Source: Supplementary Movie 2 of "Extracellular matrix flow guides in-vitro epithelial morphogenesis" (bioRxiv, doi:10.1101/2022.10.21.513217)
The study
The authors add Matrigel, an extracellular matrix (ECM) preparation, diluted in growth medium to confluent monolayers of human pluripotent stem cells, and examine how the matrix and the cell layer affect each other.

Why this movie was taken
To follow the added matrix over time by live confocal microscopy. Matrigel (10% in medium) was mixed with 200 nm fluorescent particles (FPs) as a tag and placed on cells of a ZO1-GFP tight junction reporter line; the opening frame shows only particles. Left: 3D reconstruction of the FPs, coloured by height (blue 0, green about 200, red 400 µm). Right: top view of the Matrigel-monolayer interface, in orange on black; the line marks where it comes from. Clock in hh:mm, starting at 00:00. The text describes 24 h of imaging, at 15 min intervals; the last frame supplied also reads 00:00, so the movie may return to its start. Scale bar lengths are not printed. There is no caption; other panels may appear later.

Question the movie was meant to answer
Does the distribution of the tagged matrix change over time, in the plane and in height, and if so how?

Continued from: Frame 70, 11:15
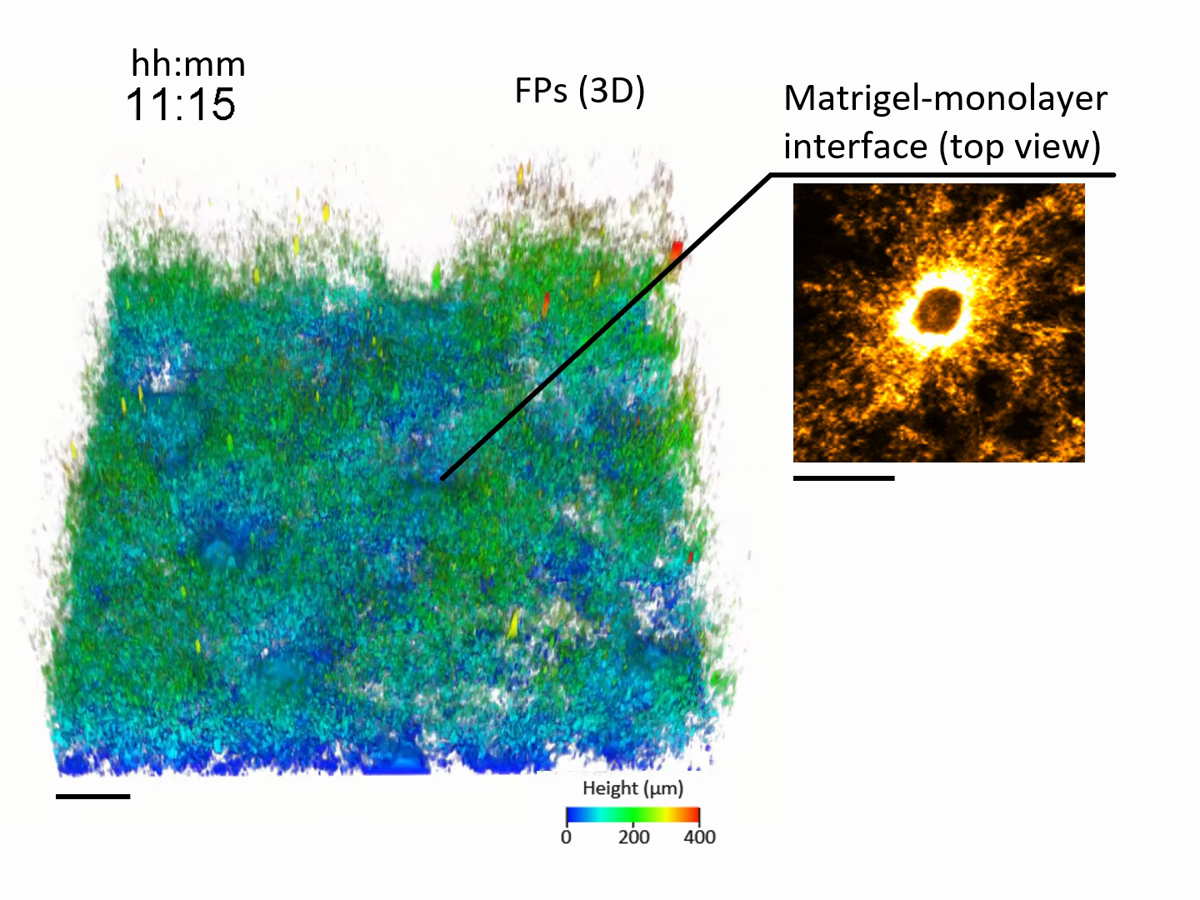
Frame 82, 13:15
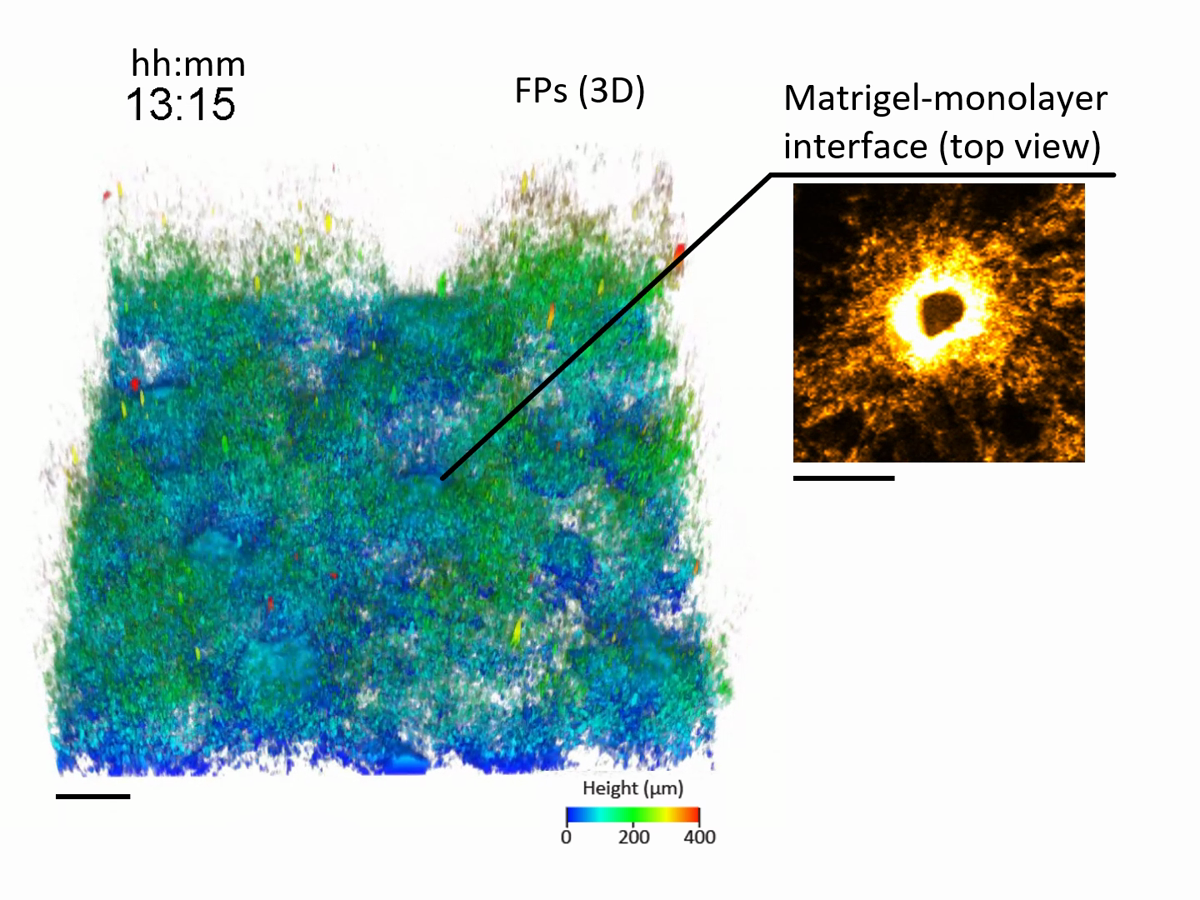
The central collector keeps drawing in matrix, and its surroundings are now being visibly depleted. By about 12:15 the ring absorbs the streak beside it, and its wall then evens out into a broad, nearly circular collar. Outlying matrix thins, especially on the side away from the dark gaps, where the margin is almost empty by 13:15, while fine strands between the gaps still point toward the ring. The core widens slightly until about 12:00-12:15, then becomes angular and ends a little smaller than at 11:15, so the collar is probably pressing on, or accumulating around, whatever occupies it.

In the volume, a smooth, low dome now shows at the ring's own site, and other domes become broader and clearer, with their tops at roughly 70-90 µm and lower ground around several of them. This strengthens the idea that the ring is a slice through a matrix-covered mound, probably of cells, repeated across the sheet. The overlying layer also loses height and becomes patchier, so gathering at the base may now be drawing it down, although continued settling could contribute.

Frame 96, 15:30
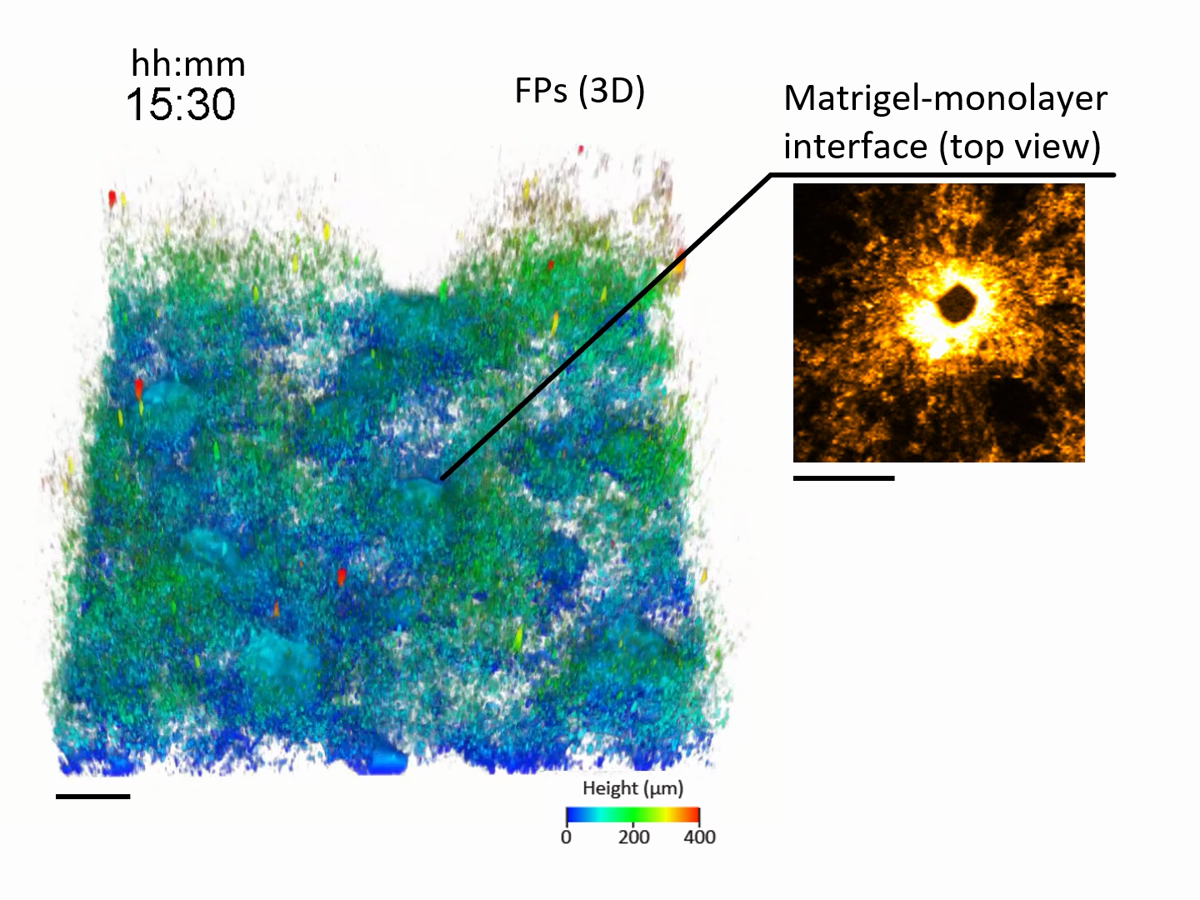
The collector is now tightening and becoming lopsided instead of growing. Over two hours its bright collar contracts and its core shrinks slowly into a small, angular hole shifted away from the thickest wall, so matrix is piling up mainly on the side nearest the dark gaps. Uneven supply or pull could cause this. The narrowing core fits matrix closing over whatever occupies it, or the imaged plane cutting nearer the top of a mound; without the cells, these cannot be separated.

Radial strands reappear across the nearly emptied margin, mostly after 14:30, so the depletion there was not final: matrix is still being drawn in from farther out or from above. One dark gap meanwhile enlarges.

In the volume, several domes become better exposed, including a distinct one near the back edge, while holes in the overlying layer widen. This supports many parallel collection sites thinning the loose matrix between them. Compact clumps still appear near 400 µm, probably sinking in from above, so settling continues alongside the gathering.

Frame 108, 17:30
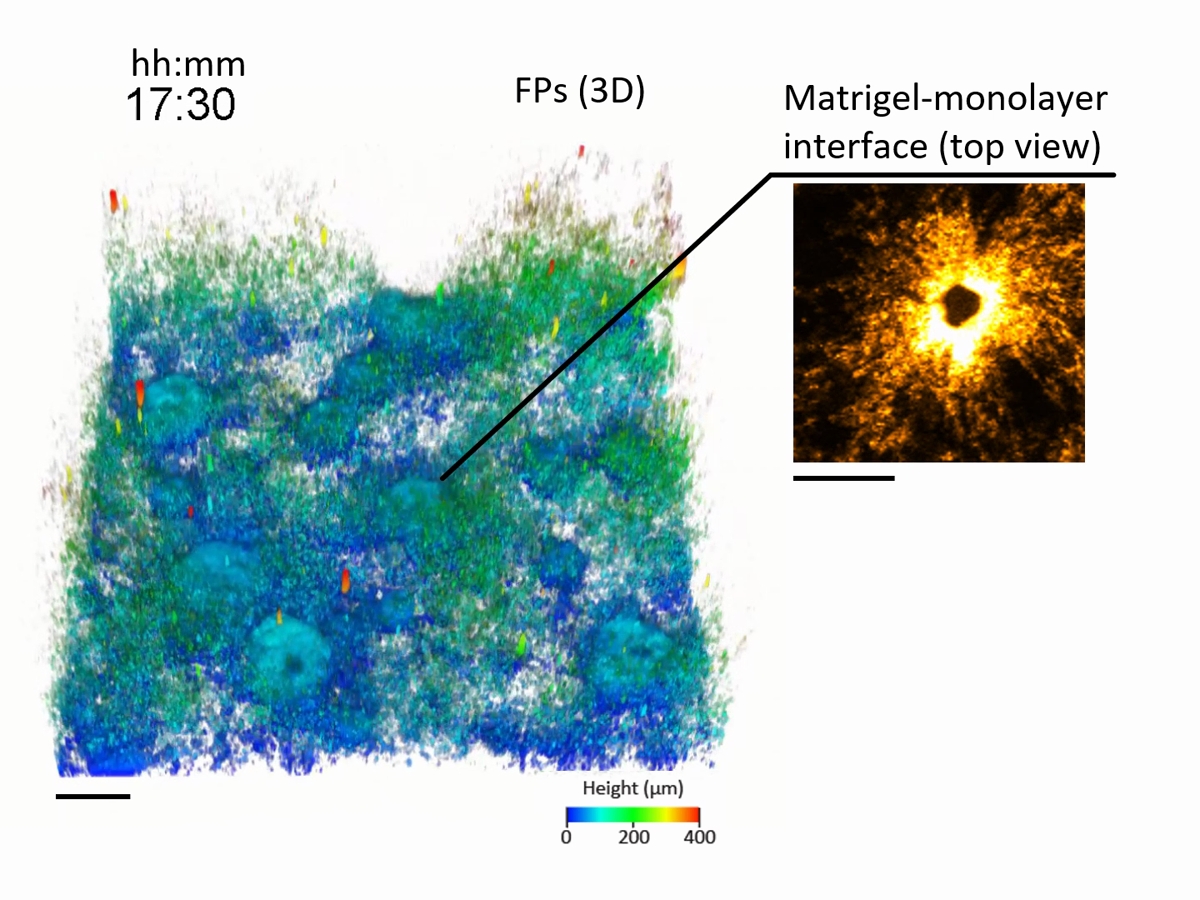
The collector has stopped closing and is organising the matrix around it into a radial, star-like array. The core stays roughly the same size, which weakens the earlier idea that matrix was closing over it. Meanwhile the surrounding clumps align into strands pointing at the ring, most clearly after 16:30. The collar gains a lobe on the side nearest the dark gaps, and the main gap becomes a wedge between strands as the far corners empty. Tension carried through linked matrix, probably generated by cells at the focus, best explains this alignment, although flow of the cell sheet could contribute.

In the volume, loose matrix thins over the domes, exposing rounder, sharper-edged mounds with tops at about 70-80 µm. The two at the front now show small dark openings near their tops. These resemble the ring's empty core, so the ring is probably one of several matrix-coated mounds with a particle-free centre, either a pit or a site where cells exclude matrix. The cells are still not shown.

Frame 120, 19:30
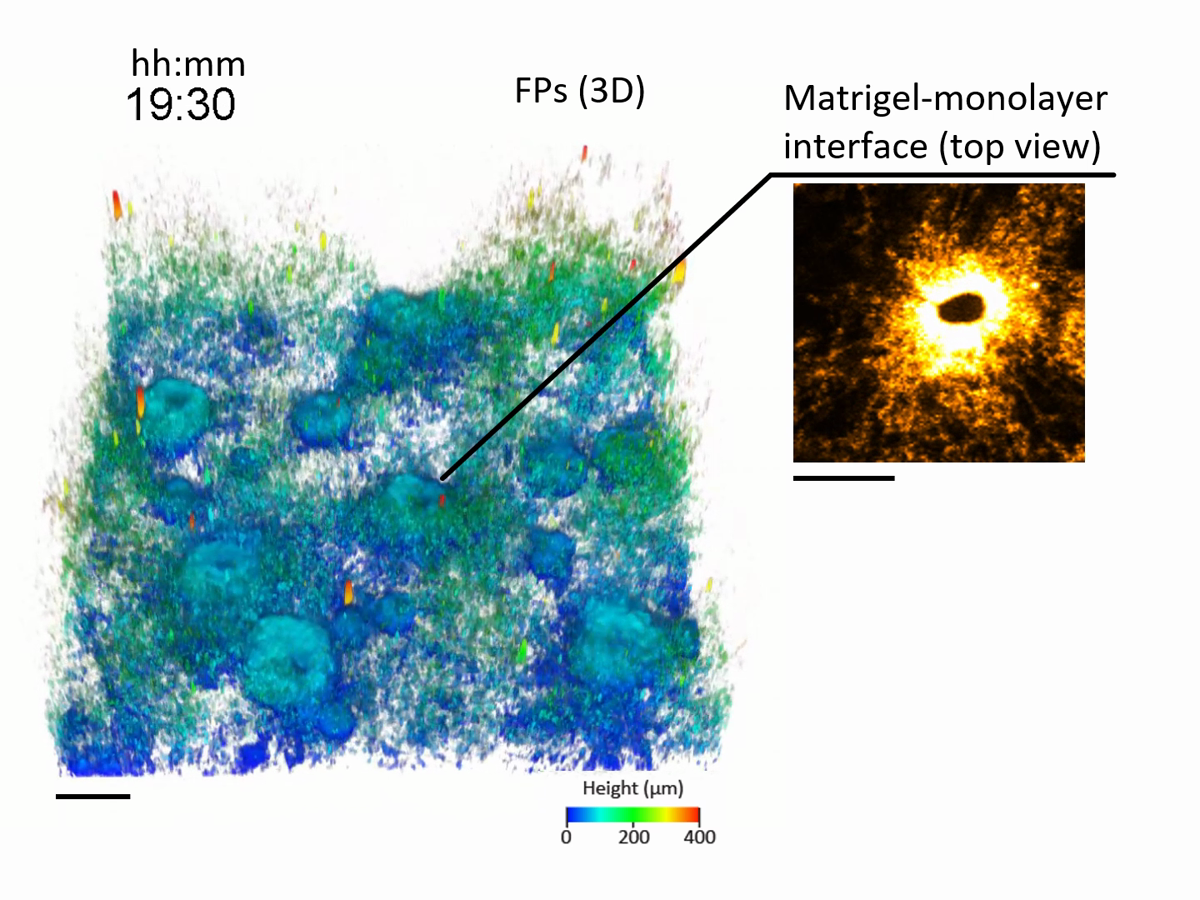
The matrix is condensing from a loose star into compact, separate mounds, while the space between them empties. Around the central ring, the radial strands draw in and the lobe nearest the dark gaps shortens and merges into a thicker, more even collar, mostly after 18:30. The core stretches from nearly round into an oval without closing, so an uneven pull or a change in whatever occupies it probably reshapes the opening. Thinner matrix then spreads into the main gap, so supply from farther out or above continues even as the margin on the opposite side empties.

Across the sheet, existing mounds sharpen and smaller ones emerge, including some beside the large front mounds, as the overlying matrix thins. Several mounds show a central dimple, but the dark openings in the two front mounds become less distinct, so these centres are not permanently empty. Settling alone would blanket the sheet; this patterned depletion favours many local collectors competing for a limited supply, probably driven by cells that remain unseen here.

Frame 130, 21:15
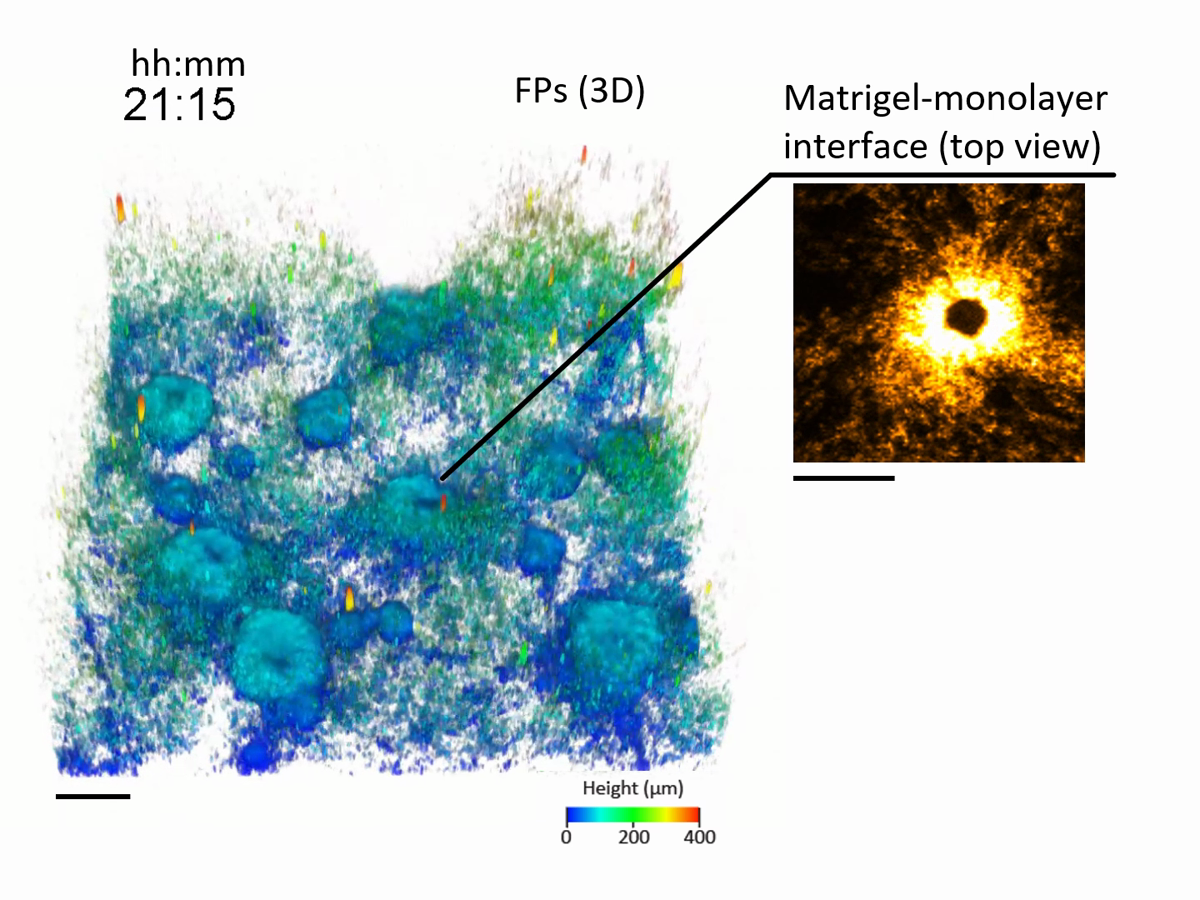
The collector briefly relaxes and then resumes pulling, with a twist, while the mounds across the sheet become more discrete. Until about 20:15 inward movement nearly stops, the bright collar shrinks and the core opens by roughly a fifth. Inflow then returns, and the surrounding matrix also swirls around the ring by about ten degrees up to 21:15. The core loses its oval shape by about 20:45 and ends rounder, but slightly larger than at 19:30 rather than closing, so the stretching was temporary. The opening therefore behaves like a deformable structure under shifting tension, perhaps around a cell group, rather than a fixed void. The swirl sweeps matrix out of the main gap, leaving a dark wedge, with a dense strand beside it running into the collar. A pause and rotation would fit uneven pulling by cells or turning of the cell sheet beneath.

In the volume, loose matrix thins further and bare ground opens near the front edge. The ring's mound now stands out with a dimple, and smaller mounds round up. One small mound comes to lie against, or partly merges with, a large front mound, so mounds may move as well as collect matrix. The cells remain unseen.

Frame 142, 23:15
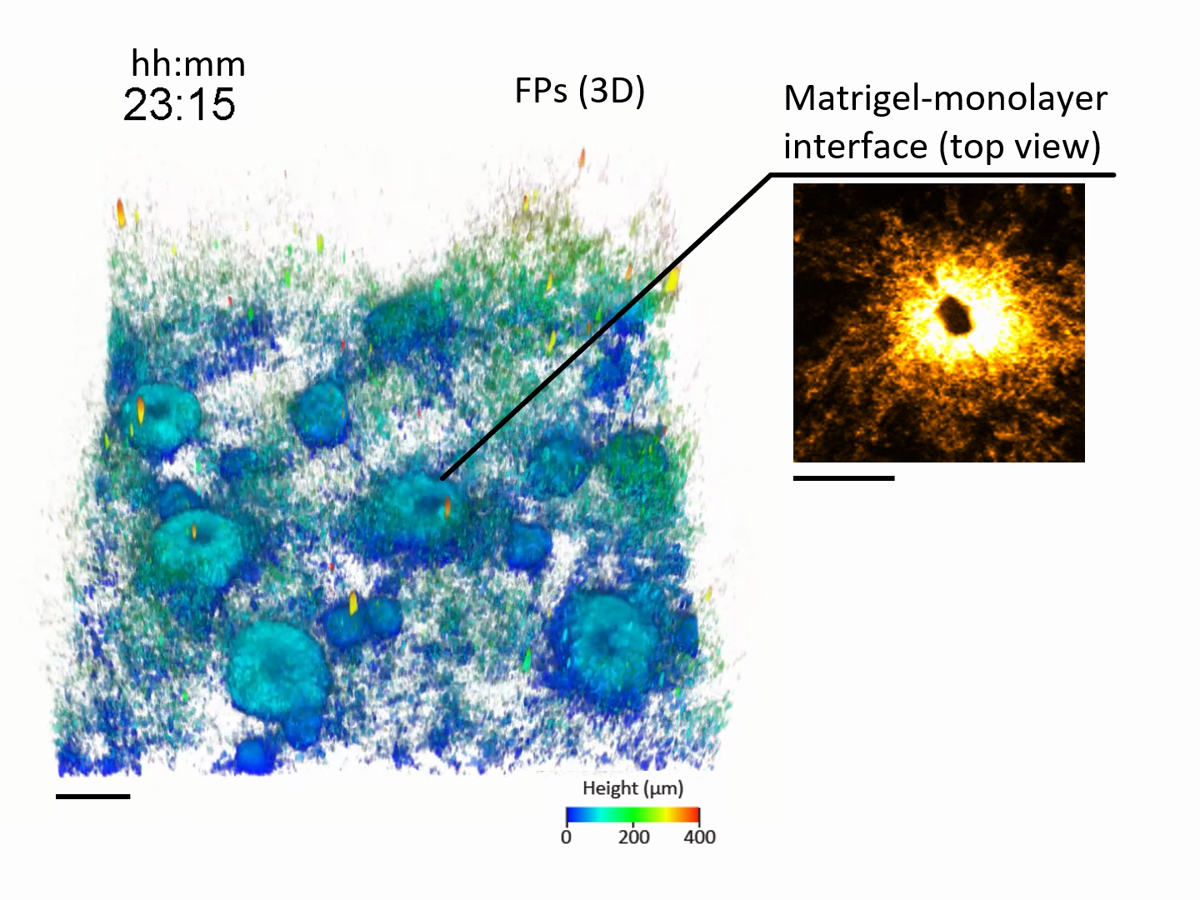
The matrix is now being hauled toward the ring faster than at any earlier time, and the mounds themselves appear to be drawn together. Inward movement climbs to about 9% of the field width per hour by 22:15 and about 11% per hour by 23:15, above the earlier maximum near 10:00-13:00, so collection comes in pulses rather than fading as matrix runs short. In the volume, two small neighbours beside a large front mound close most of the gap between them and touch, and another small mound shifts toward the ring's mound. This strengthens the idea that mounds travel, probably carried by cells pulling through shared matrix or by flow of the underlying sheet. Bare ground widens between several mounds, and one large front mound broadens while its top stays at about 70-80 µm, so it gains matrix sideways rather than upward. Dimples sharpen in some mounds but fade in that front mound, so the centres remain changeable.

At the ring, the main gap refills with fine radial strands from about 22:15, so the open wedge was temporary and supply again comes from most sides. The core stays angular until 22:45, then narrows into an oblique oval, about one and a half times longer than wide, as the collar becomes lopsided. That again suggests a deformable opening under uneven tension, perhaps around unseen cells.

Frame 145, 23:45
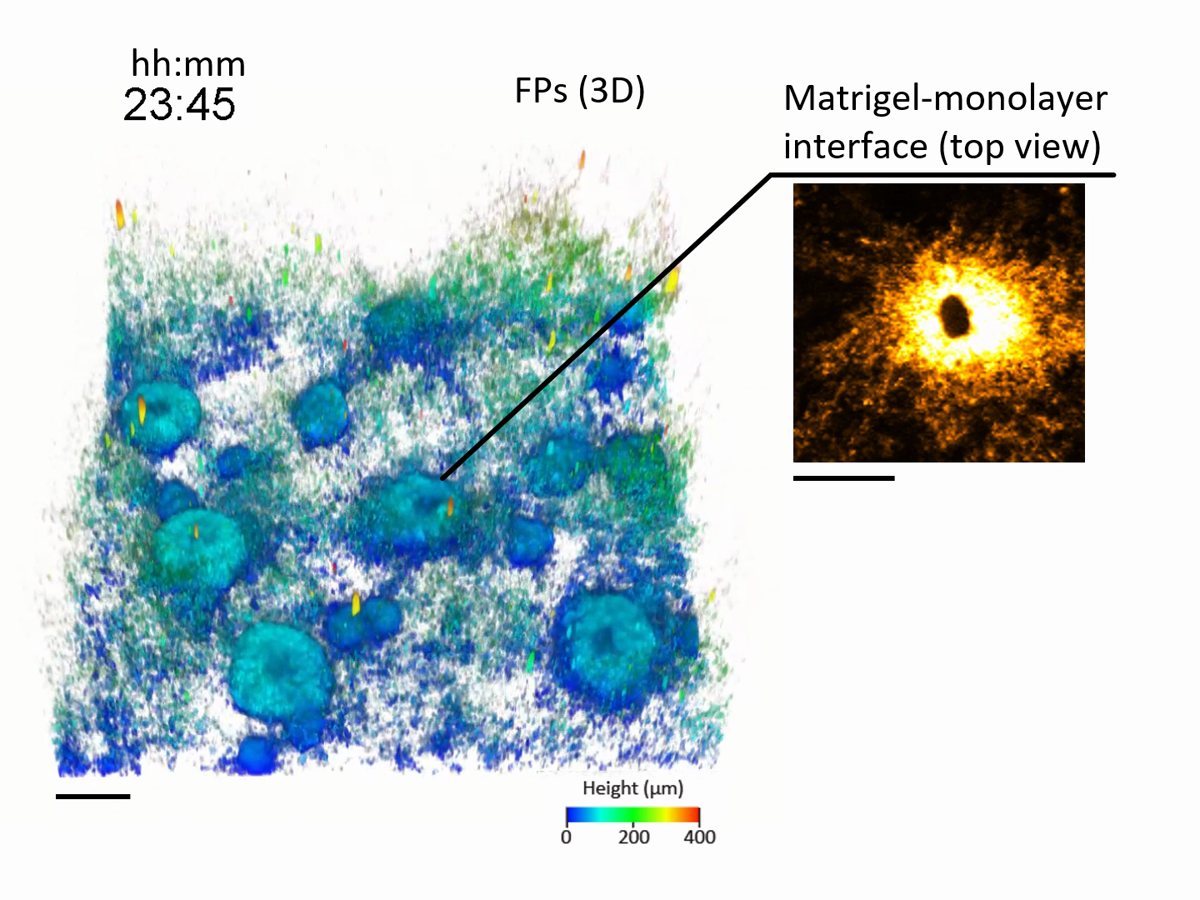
The mounds are still fusing and sharpening while matrix continues to flow toward the ring at about 9% of the field width per hour, only slightly slower than in the previous hour. The two small neighbours beside a large front mound, which were touching at 23:15, now share a more continuous outline, and the small mound at that large mound's front edge is harder to tell apart from it. This supports coalescence of neighbours, probably by cells pulling on shared matrix or by sheet flow, although matrix filling the gap between them could look similar. A small mound near the back stands out more clearly as the loose matrix around it thins. Mound tops stay at about 70-85 µm.

At the ring, the core turns from oblique to a more upright oval, mainly by 23:30, and keeps roughly the same size. The collar still gains bright matrix, stays thicker on one side, and keeps its radial strands, so the opening is probably held under uneven tension rather than closing. What occupies it remains unseen.

